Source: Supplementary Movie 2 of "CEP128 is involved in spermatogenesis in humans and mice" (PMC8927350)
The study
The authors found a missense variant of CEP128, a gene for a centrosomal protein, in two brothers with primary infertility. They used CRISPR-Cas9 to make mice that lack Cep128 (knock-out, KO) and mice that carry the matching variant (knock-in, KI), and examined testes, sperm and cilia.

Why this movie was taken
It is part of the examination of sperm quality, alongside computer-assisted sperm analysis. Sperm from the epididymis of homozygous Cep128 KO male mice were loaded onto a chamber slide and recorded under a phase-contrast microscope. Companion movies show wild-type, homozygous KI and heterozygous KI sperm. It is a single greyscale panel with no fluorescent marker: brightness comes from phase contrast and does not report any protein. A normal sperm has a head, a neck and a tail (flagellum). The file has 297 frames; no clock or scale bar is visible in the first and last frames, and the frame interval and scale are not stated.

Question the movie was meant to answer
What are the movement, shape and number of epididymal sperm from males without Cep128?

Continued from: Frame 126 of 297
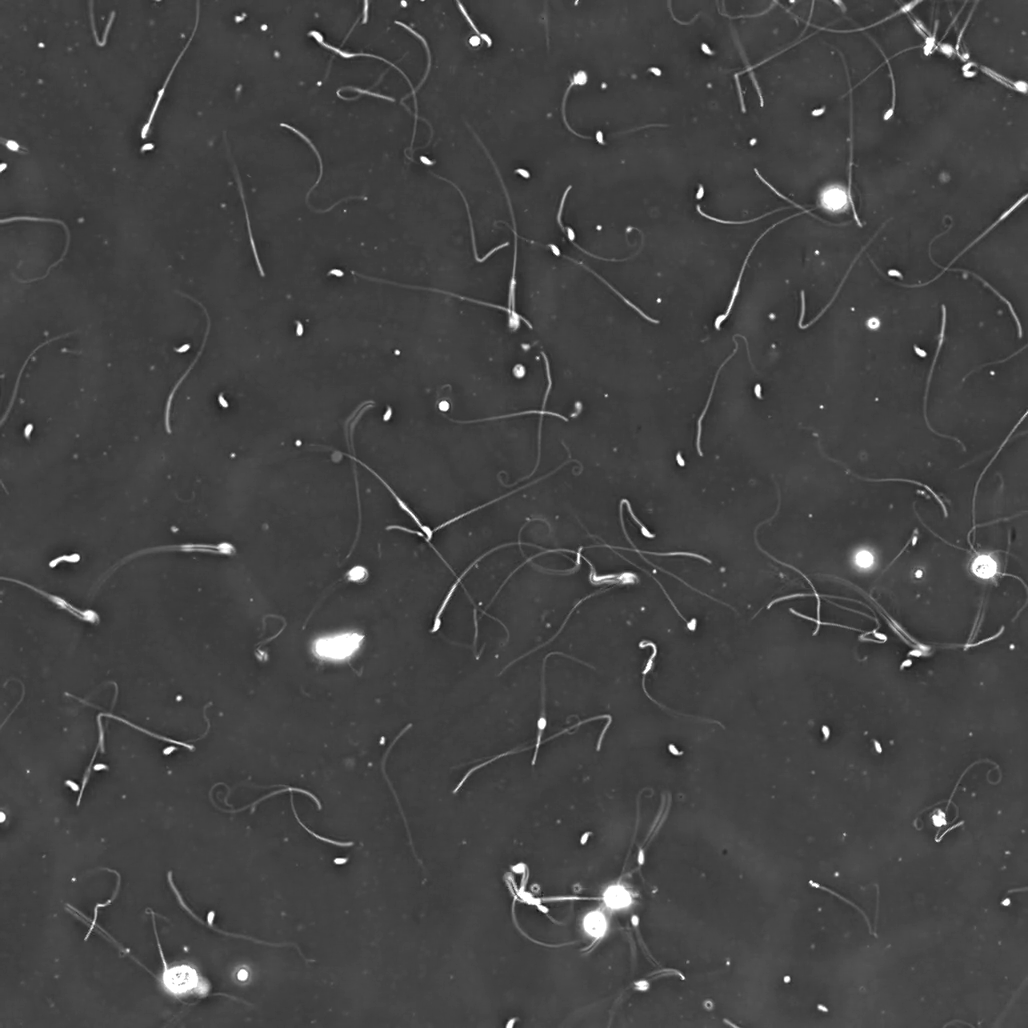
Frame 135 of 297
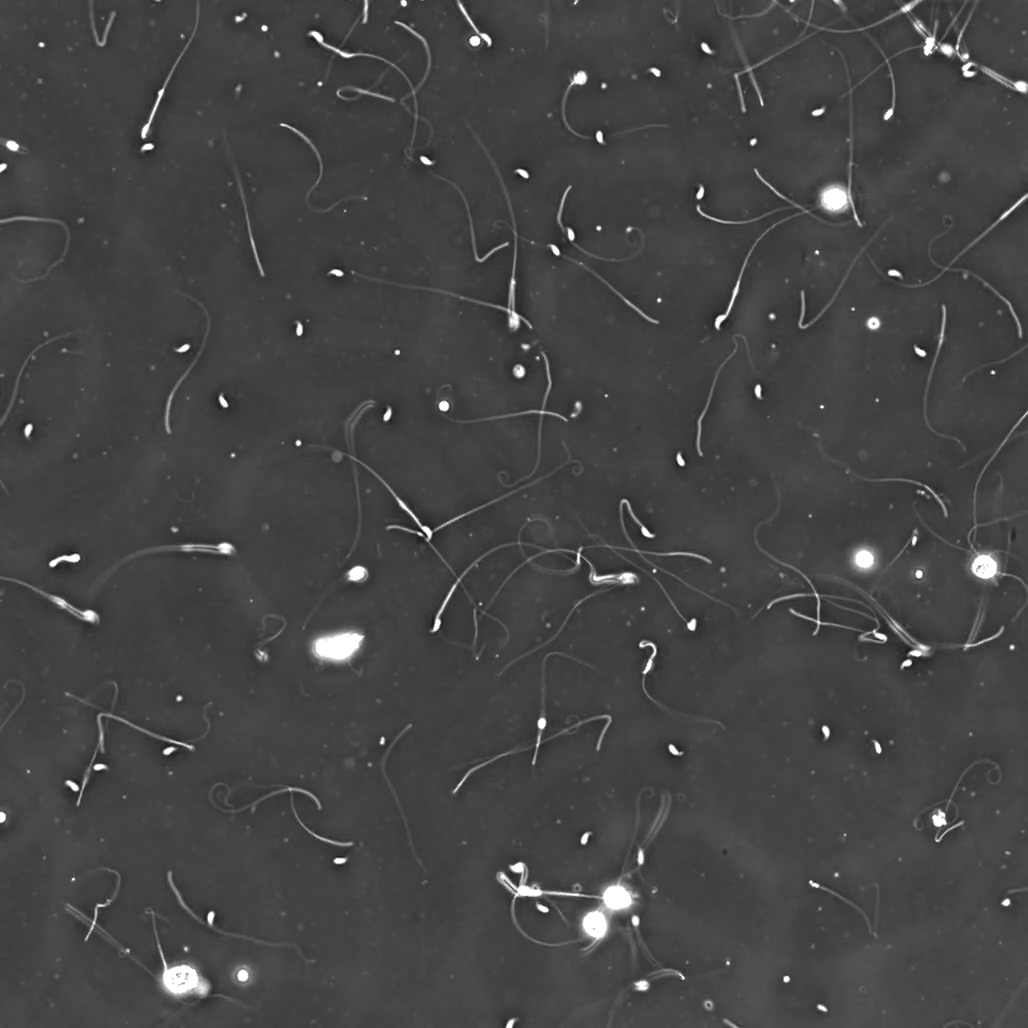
The trapped flagellum makes a quick outward stroke and then holds. After staying inward only briefly, its folded arm swings away from the hooked piece within about three frames and remains near that outward position. This fits dynein-driven bending that dwells longer at one extreme, perhaps because the fold and attachments bias the resting shape or because the motors stall against them.

The arm and junction again turn as one rocker: the junction swings back into line with the shaft and rises over the stationary ringed particle, leaving the small head behind. That head stays put when contact is lost, which strengthens the view that it is a bystander. The fine tail has unbent from a curve into a nearly straight slope and now appears to arise from the junction, not from the small head, supporting its place in the moving unit.

The flagellum at the field's edge curls its free end into a tight loop, so it bends along its own length. The other Cep128-null sperm, free heads and tails show no bending or progress.

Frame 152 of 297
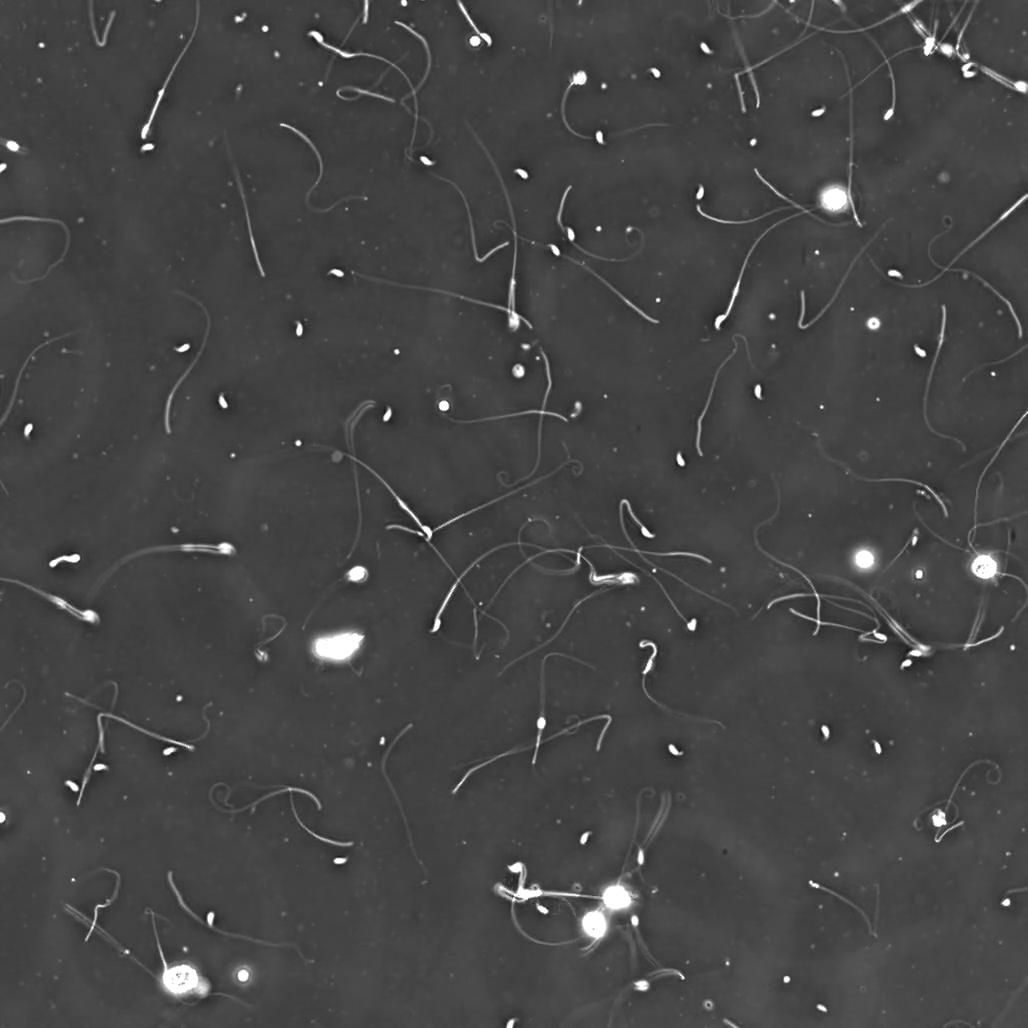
The trapped flagellum completes another full swing and ends further outward than at the last frame. Its folded arm stays out until about frame 141, snaps back toward the hooked piece within about three frames, stays inward for about three, then opens again by about frame 150. The long outward hold puts this inward stroke about eighteen frames after the one before, the widest spacing so far; the beat is still running, but irregularly.

The arm now changes shape as well as angle: its paired limbs, nearly straight before, curve toward the hooked piece, and one runs along beneath the junction. A rigid rocker is therefore too simple, because the folded tail also flexes along its length, as expected if dyneins are sliding microtubules within it. The fine tail has gone from a straight slope to an arch beneath the shaft, consistent with a bend passing into the free end of the same flagellum.

The flagellum at the field's edge folds into a loop, then straightens. The other Cep128-null sperm, free heads and tails remain still.

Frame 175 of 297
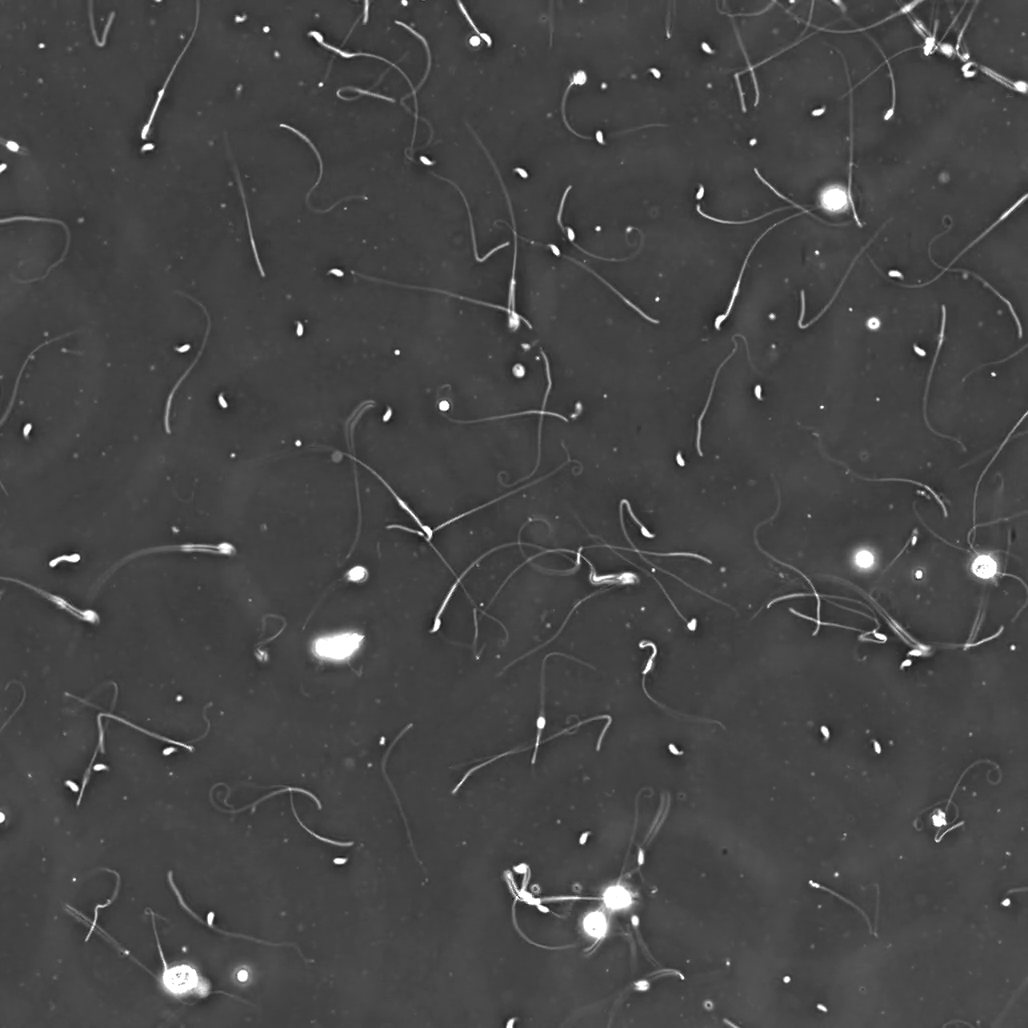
The trapped flagellum breaks its longest outward hold so far and makes two inward strokes close together. Its folded arm stays outward from about frame 150 to 164, swings in to the hooked piece by about frame 167, reopens most of the way by frame 172, and is back inward by frame 175. A long pause followed by a stroke spacing of only eight or nine frames shows that the timing is unstable, as might happen when dyneins bend a folded tail against shifting contacts.

The arm's paired limbs straighten as it closes, and the junction tips down onto the small head. The shaft's near end is pulled down with it, so the shaft is probably flexing passively. The hooked piece leans slightly away from the arm, so it is less fixed than I described earlier. The fine tail's arch under the shaft has gone, and a short curved stretch shows beyond the small head, consistent with the free end passing beneath it.

The flagellum at the field's edge leaves view for a time, then swings back in, folding sharply. The other Cep128-null sperm, free heads and tails remain still.

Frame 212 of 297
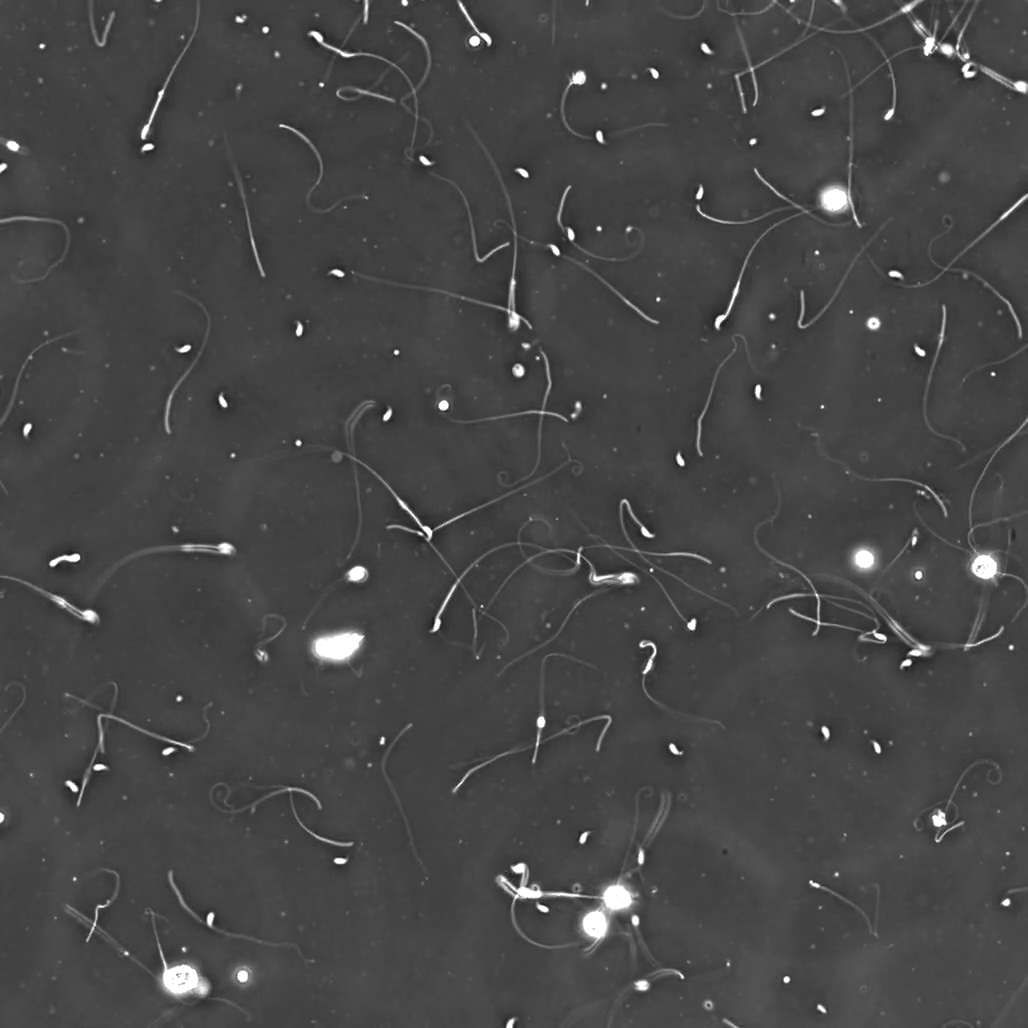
The trapped flagellum keeps beating, now reopening repeatedly to an outward position. Its folded arm stays close to the hooked piece until about frame 180, opens, and then makes two more full inward strokes, at about frames 191 and 204, each followed by another opening. The inward strokes are about twelve or thirteen frames apart, so the beat has become more regular for a while.

The junction tips down with each stroke by about as much as before, but from a slightly raised position, so it comes close to the small head and barely presses on it. The arm reaches as far inward as it did earlier, so stroke size is not falling. The clump has probably resettled a little around the beating tail. Each stroke again sends a bend along the fine tail toward the round cells, a base-to-tip pattern expected of a dynein-driven wave.

The flagellum at the field's edge also continues to sweep and curl. The other Cep128-null sperm, free heads and tails remain still.

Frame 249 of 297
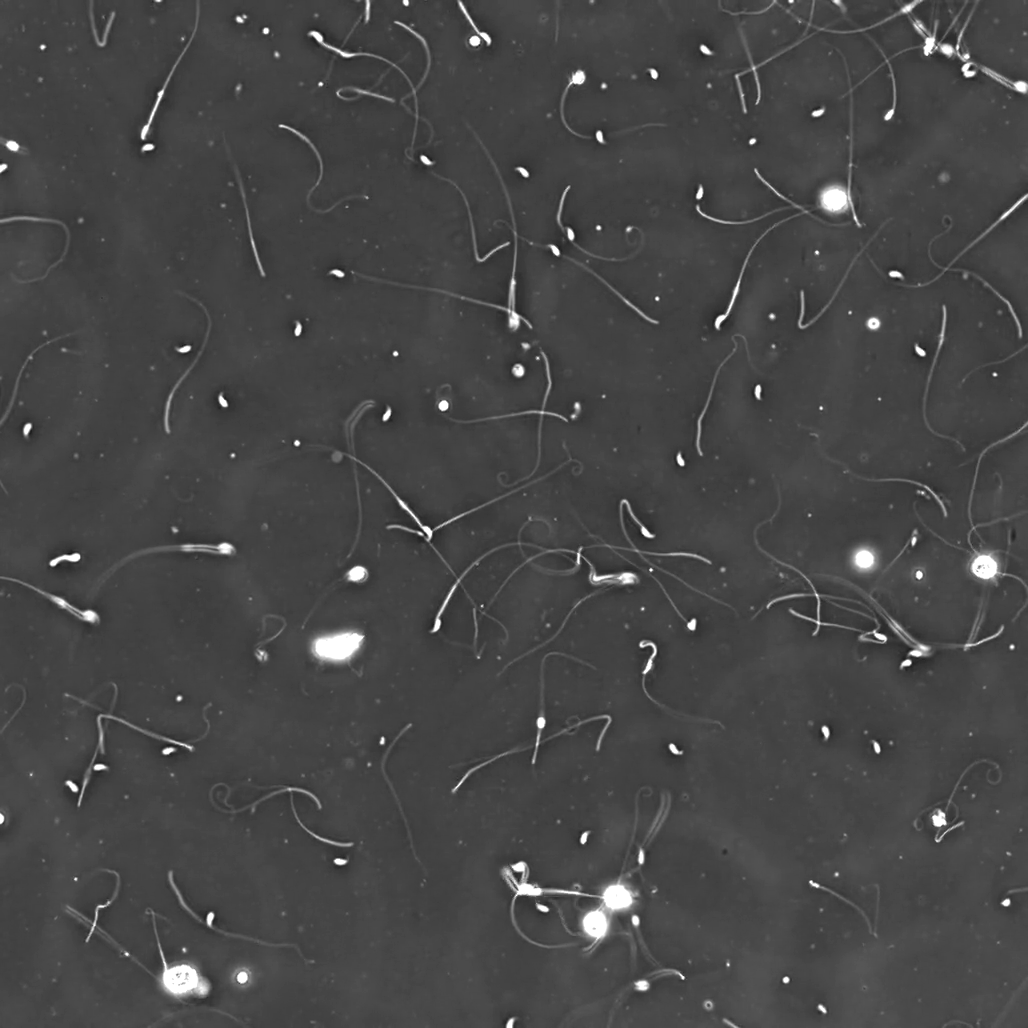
The trapped flagellum is still active, with four inward strokes at about frames 216, 228, 235 and 246. Their spacing varies from about seven to twelve frames, so the steadier rhythm seen just before has not lasted. At frame 249 the arm is swinging outward: it still stands fairly upright, with its blurred tip near the hooked piece, but the junction has already risen off the small head. The junction thus moves slightly ahead of the arm's tip on this return, as expected if bending shifts along a flexible folded tail rather than turning it as one rigid rocker.

A fine S-shaped tail lies below the shaft, running toward the round cells, with a faint loop beside them. It is probably the free distal flagellum carrying the bend launched by the latest stroke, though overlap prevents tracing it to the junction.

The flagellum at the field's edge leaves view and returns. Near another round cell, the long tail that had slowly straightened now bows more and more sharply, probably as its end is held against that cell. The other Cep128-null sperm, free heads and tails remain still, and none swims.

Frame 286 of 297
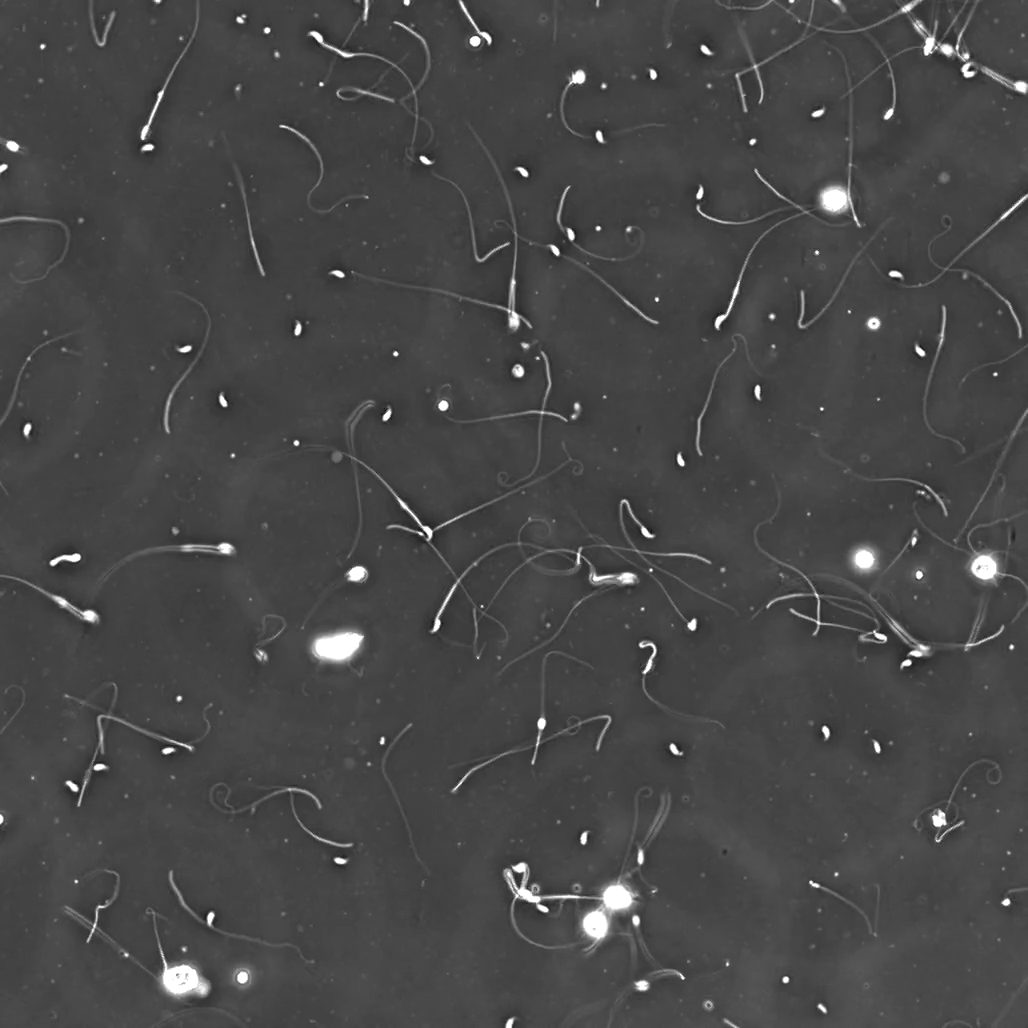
A long tail near another round cell suddenly springs free: after bowing into an almost right-angled bend by about frame 266, it straightens within roughly fifteen frames, and its free end swings away from the cell. It looks like release of stored elastic strain when the end slips loose. What loaded it lies outside the field, perhaps a pushing sperm or fluid flow, so this need not be dynein activity in the tail itself.

The trapped flagellum is still beating, with inward strokes at about frames 260, 274 and 287, so the spacing is thirteen or fourteen frames and steadier than just before. At the latest inward extreme the junction again presses down toward the small head, pulling the shaft's near end down and bowing the shaft. Between strokes the fine tail passes through fresh S-shapes as bends travel toward the round cells.

The flagellum at the field's edge also bends sharply and re-extends. Dynein activity thus probably persists in two tails close to the movie's end, so neither has visibly run out of ATP. The other Cep128-null sperm, free heads and tails remain still, and none swims.

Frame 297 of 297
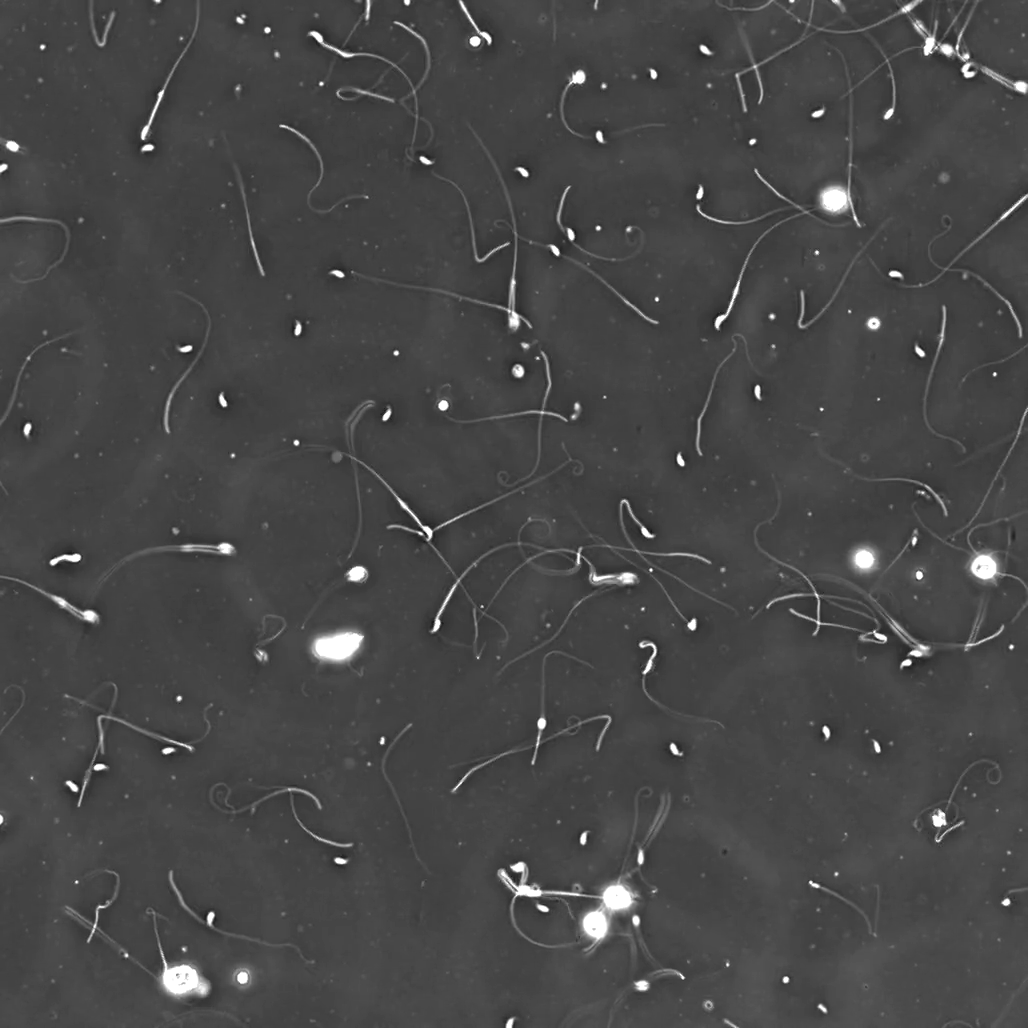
The trapped flagellum ends the movie still active: it holds its inward bend for about four frames, opens outward by about frame 292, and is near that position at the end. The next inward stroke would be due just after recording stops. As the arm opens, the junction lifts off the stationary small head and the bowed shaft straightens, probably by elastic recoil.

The fine tail now appears as a nearly continuous line from the junction, beneath the shaft, then bending toward the round cells. This is the best support yet that it is the free end of the beating flagellum, although overlap at the junction still hides the connection. The flagellum at the field's edge is fainter and probably out of focus, but still changes shape. The tail that sprang free keeps its straighter form.

The other Cep128-null sperm, free heads and tails remain still. Across the movie, separated or folded sperm predominate and none swims, yet two tails probably retain working dyneins. One field cannot show whether sperm number is reduced, and handling may have caused some breakage.

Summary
A sperm swims when dyneins slide the axoneme's microtubules, ATP fuels that sliding, and the neck passes the thrust to the head. In these Cep128-null sperm the system looks disrupted from frame 1: many heads and tails lie apart, and several joined sperm are folded near the head. Almost all keep the same places and curves to frame 297, so they generate no visible bending.

There are two clear exceptions. One is a folded flagellum trapped in a clump by the round cells. It beats from the first frames: its arm swings in at about frames 5, 20, 32, 43 and 52, and is still swinging at 260, 274 and 287. Strokes mostly come 8 to 14 frames apart, with irregular beats and long outward holds, the longest at about frames 150 to 164. In nearly every cycle a bend runs along the fine tail from the junction toward the round cells, so dynein-driven waves are much more likely than drift. The fold and attachments probably absorb the work, since the clump goes nowhere. The other is a flagellum at the field's edge, its base out of view, which bends, loops and straightens on and off throughout. A third tail, near another round cell, bows slowly and springs straight after about frame 266, probably a passive release. The frame interval is unknown, so none of this converts to seconds.

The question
The movie answers partly. Movement is clearest: no sperm swims in this field, and only two flagella show sustained beating. The same group's wild-type and heterozygous knock-in movies show many swimming sperm, while nearly all sperm in the homozygous knock-in movie lie still. Shape is also fairly clear: free heads, tails without visible heads, and folded, kinked or coiled sperm are common from frame 1. About thirty heads lie isolated here, against about two in the wild-type field, although wild-type clumps could hide some. Folded sperm also appear in the homozygous knock-in field. Fine neck and axoneme structure is not resolved, and some breakage could come from handling. Number is not answered: one field without a known dilution or scale cannot give a concentration, and free heads and tails complicate counting. Attributing the defects to Cep128 loss still needs counts from replicate males.

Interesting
First, heads and tails often separate. Loss of Cep128 might weaken the head–tail coupling at the neck; in other mouse mutants, losing a coupling protein there decapitates sperm (PMC8363609). Separation is certain, but its cause is not. Electron microscopy of testicular and epididymal sperm, with wild-type sperm handled identically, would show where breakage begins.

Second, several joined sperm fold close to the head, and the beating arm may itself be a hairpin, although an out-of-focus midpiece could look doubled. In other mouse mutants, such folds reflect a weak midpiece–principal piece junction (PMC11648301); osmotic swelling can also cause them. I am unsure which applies. Staining the annulus and varying osmolarity would separate these.

Third, two tails keep beating, probably by dynein, so motor activity can survive Cep128 loss in some sperm. I am confident both are active, but less so about which sperm owns the fine tail in the clump, or what the edge flagellum is attached to. High-speed imaging, viability staining, and ATP reactivation of demembranated sperm would show whether still tails are dead, lack energy or have defective axonemes.

